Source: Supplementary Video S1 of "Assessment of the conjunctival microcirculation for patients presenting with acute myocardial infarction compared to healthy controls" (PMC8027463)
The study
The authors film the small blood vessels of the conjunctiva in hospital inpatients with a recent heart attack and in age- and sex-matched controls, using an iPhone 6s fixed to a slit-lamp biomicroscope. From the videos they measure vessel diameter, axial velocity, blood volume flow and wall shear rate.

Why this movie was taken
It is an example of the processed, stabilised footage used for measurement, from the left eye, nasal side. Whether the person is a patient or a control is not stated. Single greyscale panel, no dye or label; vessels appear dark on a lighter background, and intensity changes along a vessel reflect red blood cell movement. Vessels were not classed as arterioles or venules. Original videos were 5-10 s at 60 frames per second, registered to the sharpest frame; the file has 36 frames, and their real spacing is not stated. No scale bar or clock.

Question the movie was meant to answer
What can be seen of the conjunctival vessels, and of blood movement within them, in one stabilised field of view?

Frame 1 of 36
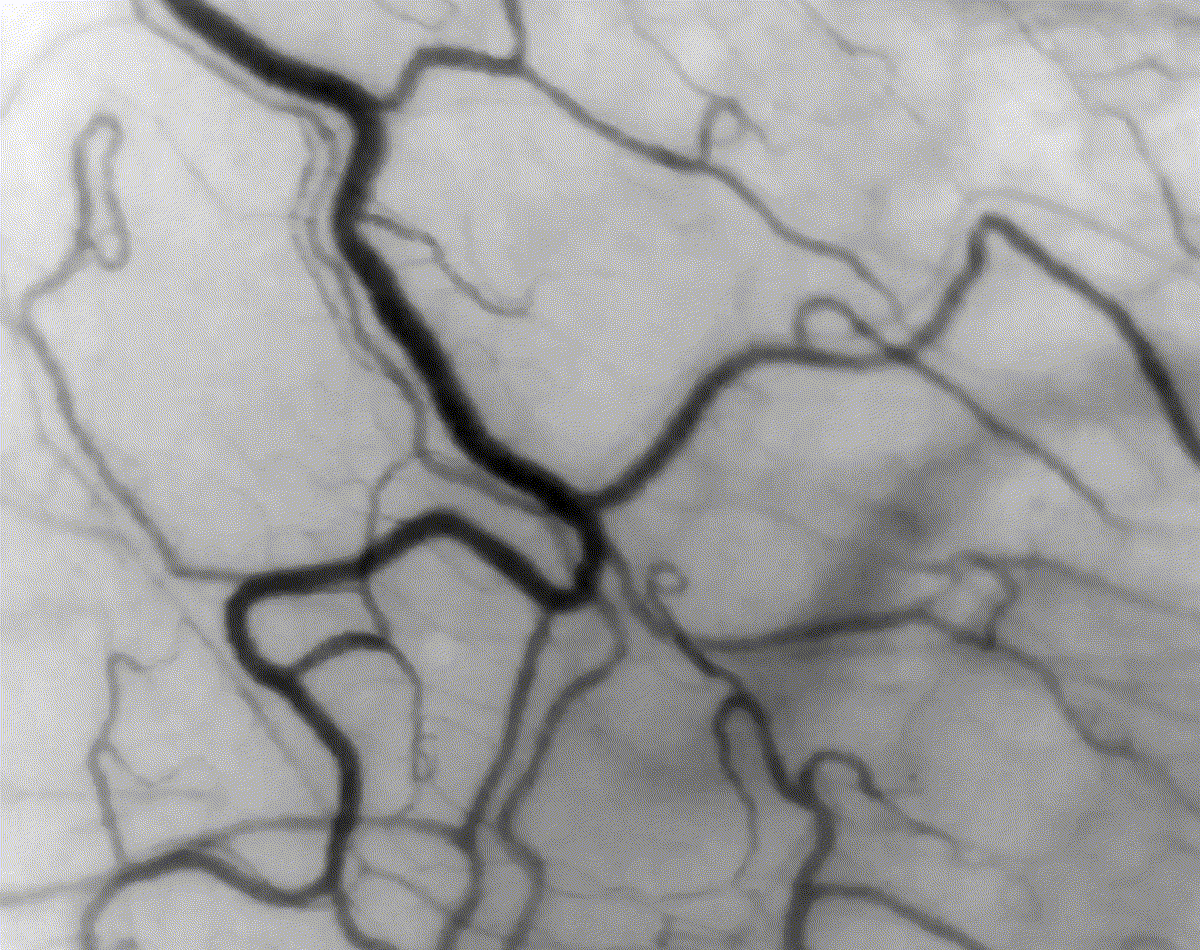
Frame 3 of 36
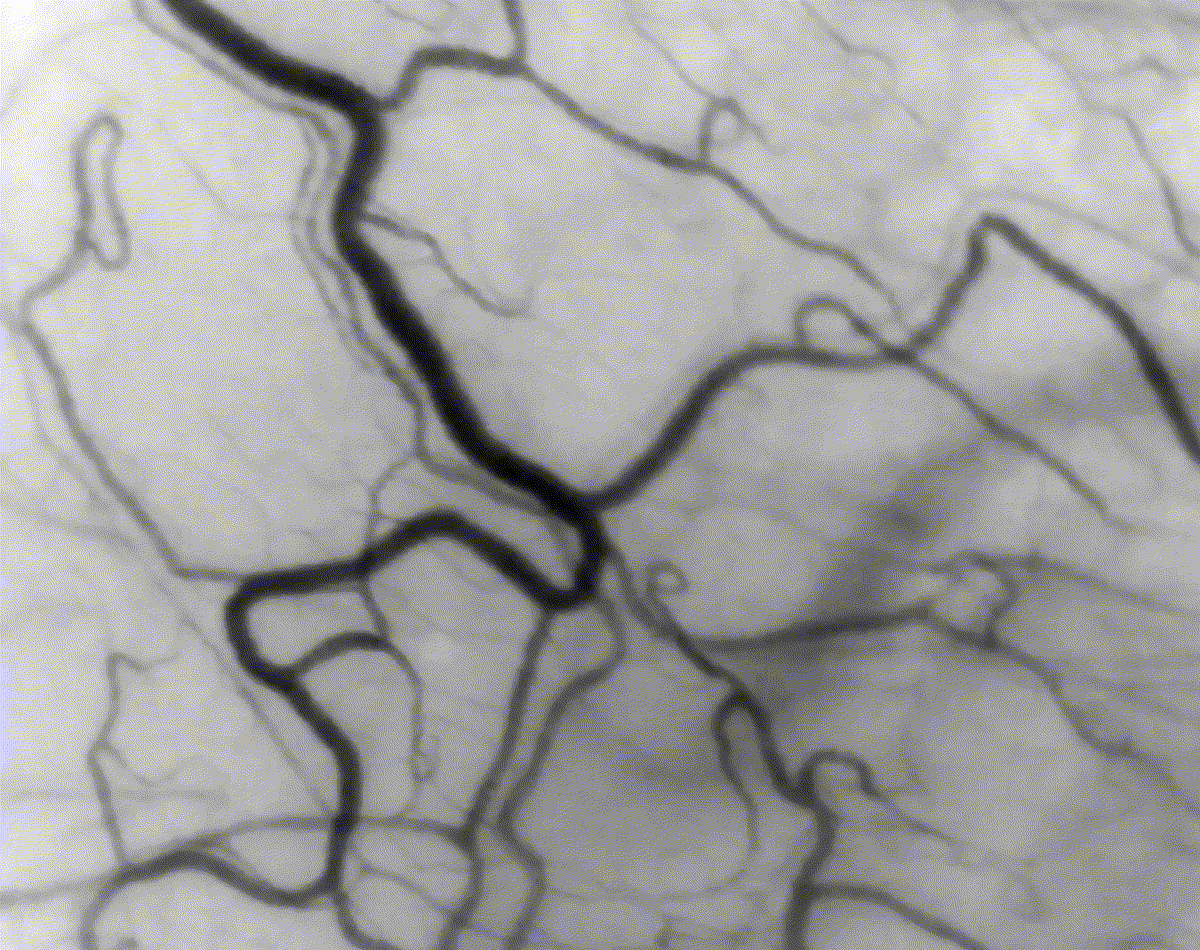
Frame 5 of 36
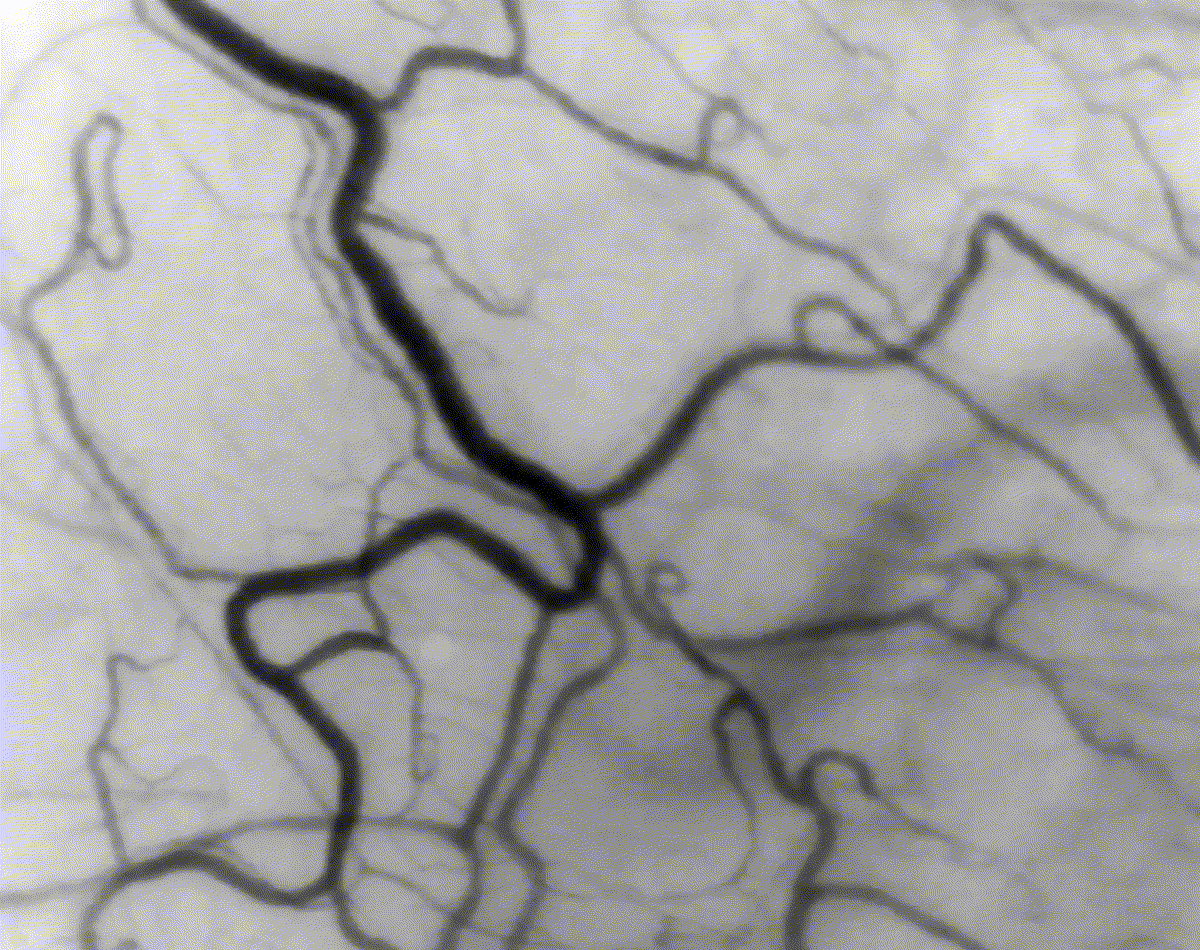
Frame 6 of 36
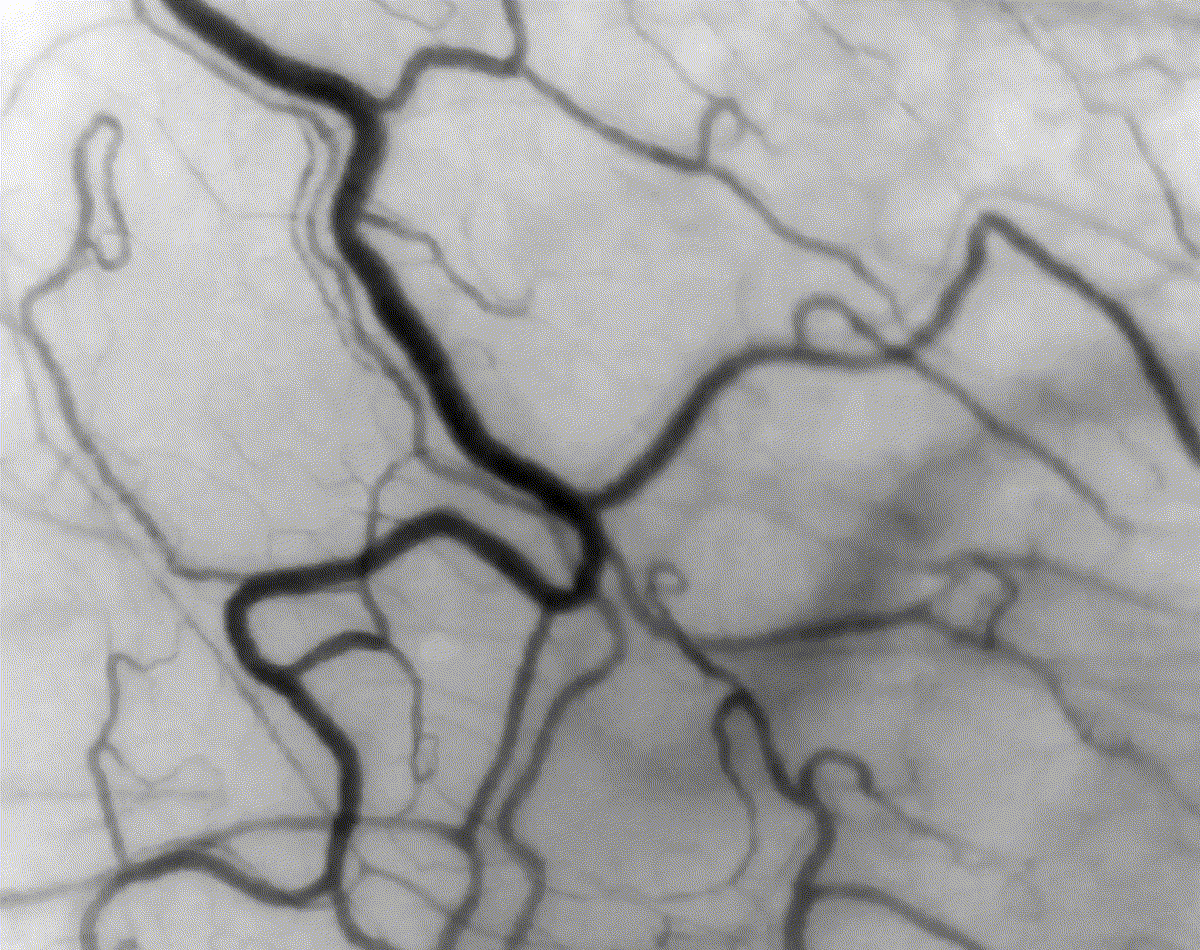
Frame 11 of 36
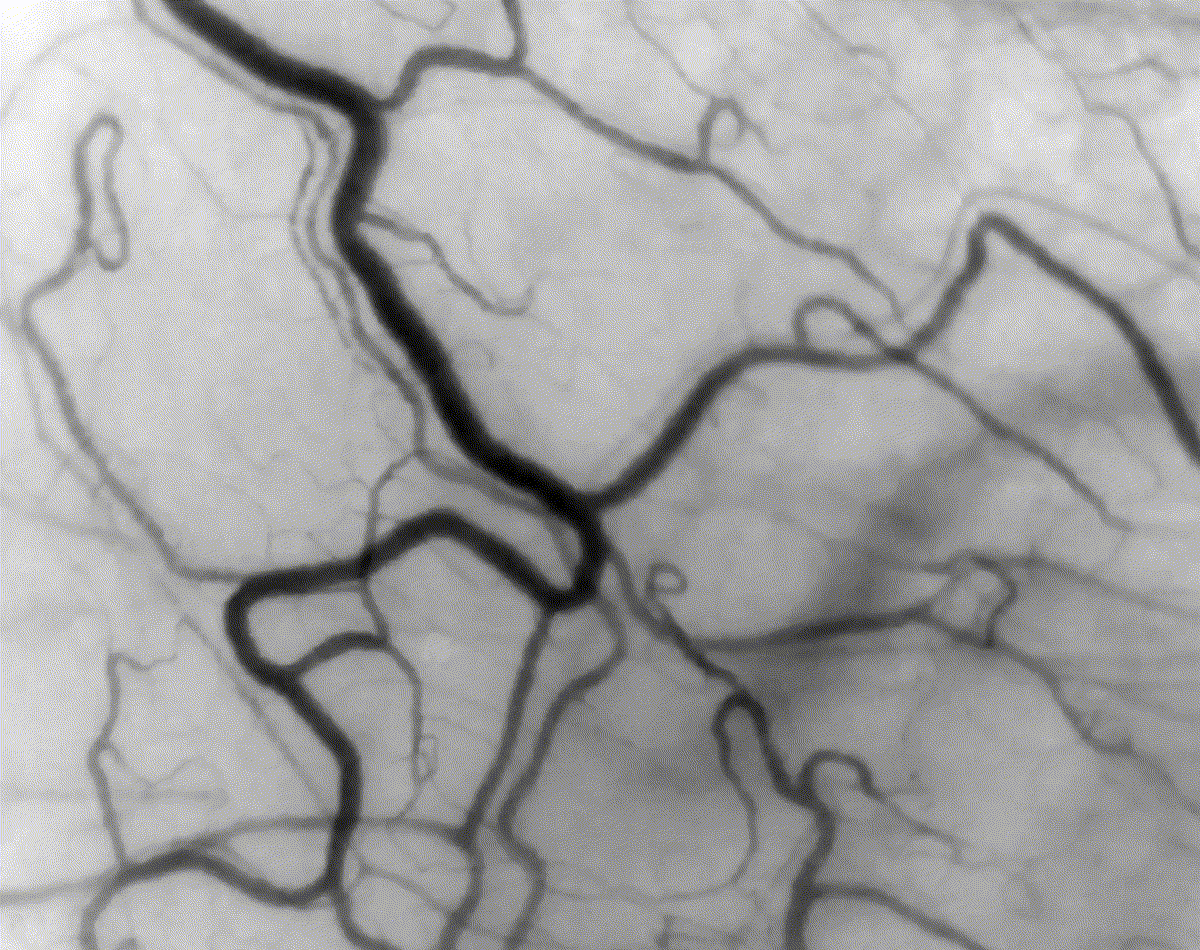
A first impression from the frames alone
Two blood streams run toward each other inside one thin vessel. Seen in frames (my tracking in the notes): darker and paler stretches travel from both ends of the inner companion toward a point just past the fork, at about twice the per-frame speed of the long thin vessel. Established: steady flow cannot converge without an outlet, and arteriolar arcades fed from two sides can contain such a meeting point. Inference: this is probably an arcade with a hidden exit, perhaps into the faint outer companion or a link out of the focal plane. If so, the meeting point is a low-shear site that may shift with the heartbeat. The main alternative is temporal aliasing: if the pattern moves more than half its repeat length per frame, one direction would be read backwards.

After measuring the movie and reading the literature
Two blood streams meet in one eye vessel
In one thin vessel on the white of a healthy person's eye, blood runs inward from both ends toward a pale, narrow, slow stretch, so it must leave through an outlet that this film does not show.

One thin vessel beside the broad collecting venule carries blood inward from both ends. This is one vessel in one movie, and no other movie exists to repeat it. No outlet was seen, so the reason the two streams can meet is inferred.

The opposed flow itself is solid. The upper stream runs away from the upper-left end at 10 px/frame, slowing to 5.5 past the fork. The lower stream runs the other way at about 8 px/frame. Each limb keeps its direction in 3 of 3 thirds of the movie against frame-shuffled copies, and paths shifted off the vessel show no such pair. Of 9 paths measured, only this one reverses strongly; 6 run one way and 2 are unclear. Aliasing fails, since displacement grows with frame lag and the pattern has no strong repeat. Registration drift is at most 0.2 px.

The meeting place is a stretch rather than a point. About 60 px past the fork the vessel becomes narrow and pale. Slow drift toward the upper end is clear there only in frames 1-12; later thirds are not significant. I had read this as flow dying away, but sharpness halves in the late frames, so I withdraw that. Fast, very faint flow through the pale stretch would have been missed.

Both feeds divide in the direction of flow, and nearby branches run toward the broad vessel. This fits an arcade on the arterial side that empties out of the focal plane, at perhaps 0.7. The upper stream ends at a dark bulb and the lower limb changes abruptly, which hints at two outlets, but that is a guess. Two vessels that each dive, with a separate capillary between, remains at 0.2. The outer companion carries weak forward motion but leaves upstream of the meeting place, so it is a poor candidate for the outlet.

The source paper does not report this. Its three figures show apparatus, workflow and box plots, a word search finds nothing, and the supplement says the subject is a healthy control, so nothing here bears on infarction. The nearest known result is converging flow with a near-still middle in mouse collaterals (PMC6695737). What remains new is the place: a human conjunctival vessel. A single mean velocity for such a vessel would mislead (inference). A depth series at a known frame rate would find the outlet and settle the main rival.

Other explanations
1. Two vessels that each dive at their own end, with a separate pale capillary between. For: abrupt ends, narrow pale middle. Against: the mean image looks continuous, and slow drift runs through the middle in frames 1-12. About 0.2, and not testable without depth.
2. Temporal aliasing. For: frame interval unknown. Against: displacement scales with lag, streaks are long, no strong repeat. About 0.02.
3. Outer companion as the outlet. It leaves at the fork, upstream of the meeting place. It is not empty: weak forward motion of about 2 px/frame at s 55-150 (r 0.13-0.14, p 0.016), none resolved at s 150-285 (p 0.25-0.85), and upward motion near its lower end where the path merges with the inner vessel. It could drain some of the upper feed but does not explain the meeting stretch. About 0.05 as main outlet. It may itself be fed from both ends; unclear.
4. Registration warp, focus or bleed from the broad vessel. Against: drift at most 0.2 px, offset paths negative. Under 0.02 for the convergence, but focus loss does confound the late frames.
5. Movie reversed in time, so streams diverge. Against: branches would then leave the broad vessel. About 0.03.

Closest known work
Nearest: PMC6695737 (opened, passages). In mouse collaterals 'blood flow converges from opposite directions, resulting in an average flow of near or at zero in the center-most segment'. Same: feeding from both ends with a slow middle. Differs: anaesthetised mouse, arterial collaterals. What is left as new: the place only, a human conjunctival vessel in one healthy person, with a pale narrow middle.
PMC6345695 (opened, passages): hamster muscle arcading arterioles that give rise to terminal branches; the same layout as inferred, no opposed streams in the passages found.
PMC7067739 (opened, passages): flow reversal in rat pial collaterals after occlusion; different trigger.
PMC6516827 (opened, passages), PMC6528339 (opened), PMC9023476 (opened; same imaging method), PMC8980479 (opened): no converging flow in the passages found.
PMC6451216 (conjunctival flow in healthy people): not opened.

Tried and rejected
- Withdrawn: slowing of the connector during the movie (-1.5, -0.75, -0.25 px/frame). After removing static pattern its direction is significant in 1 of 3 thirds, and sharpness halves in late frames, so slowing cannot be separated from focus loss.
- Heartbeat shift of the meeting place: not testable. The lower limb reads -9.75, -8.25, -6.5 by thirds, while other vessels change little or inconsistently, and focus falls.
- Tracing the outlet by lagged correlation: uninformative.
- First velocity pass without temporal high-pass was dominated by static patterns and replaced.
- Aliasing, drift and vessel bleed: rejected.

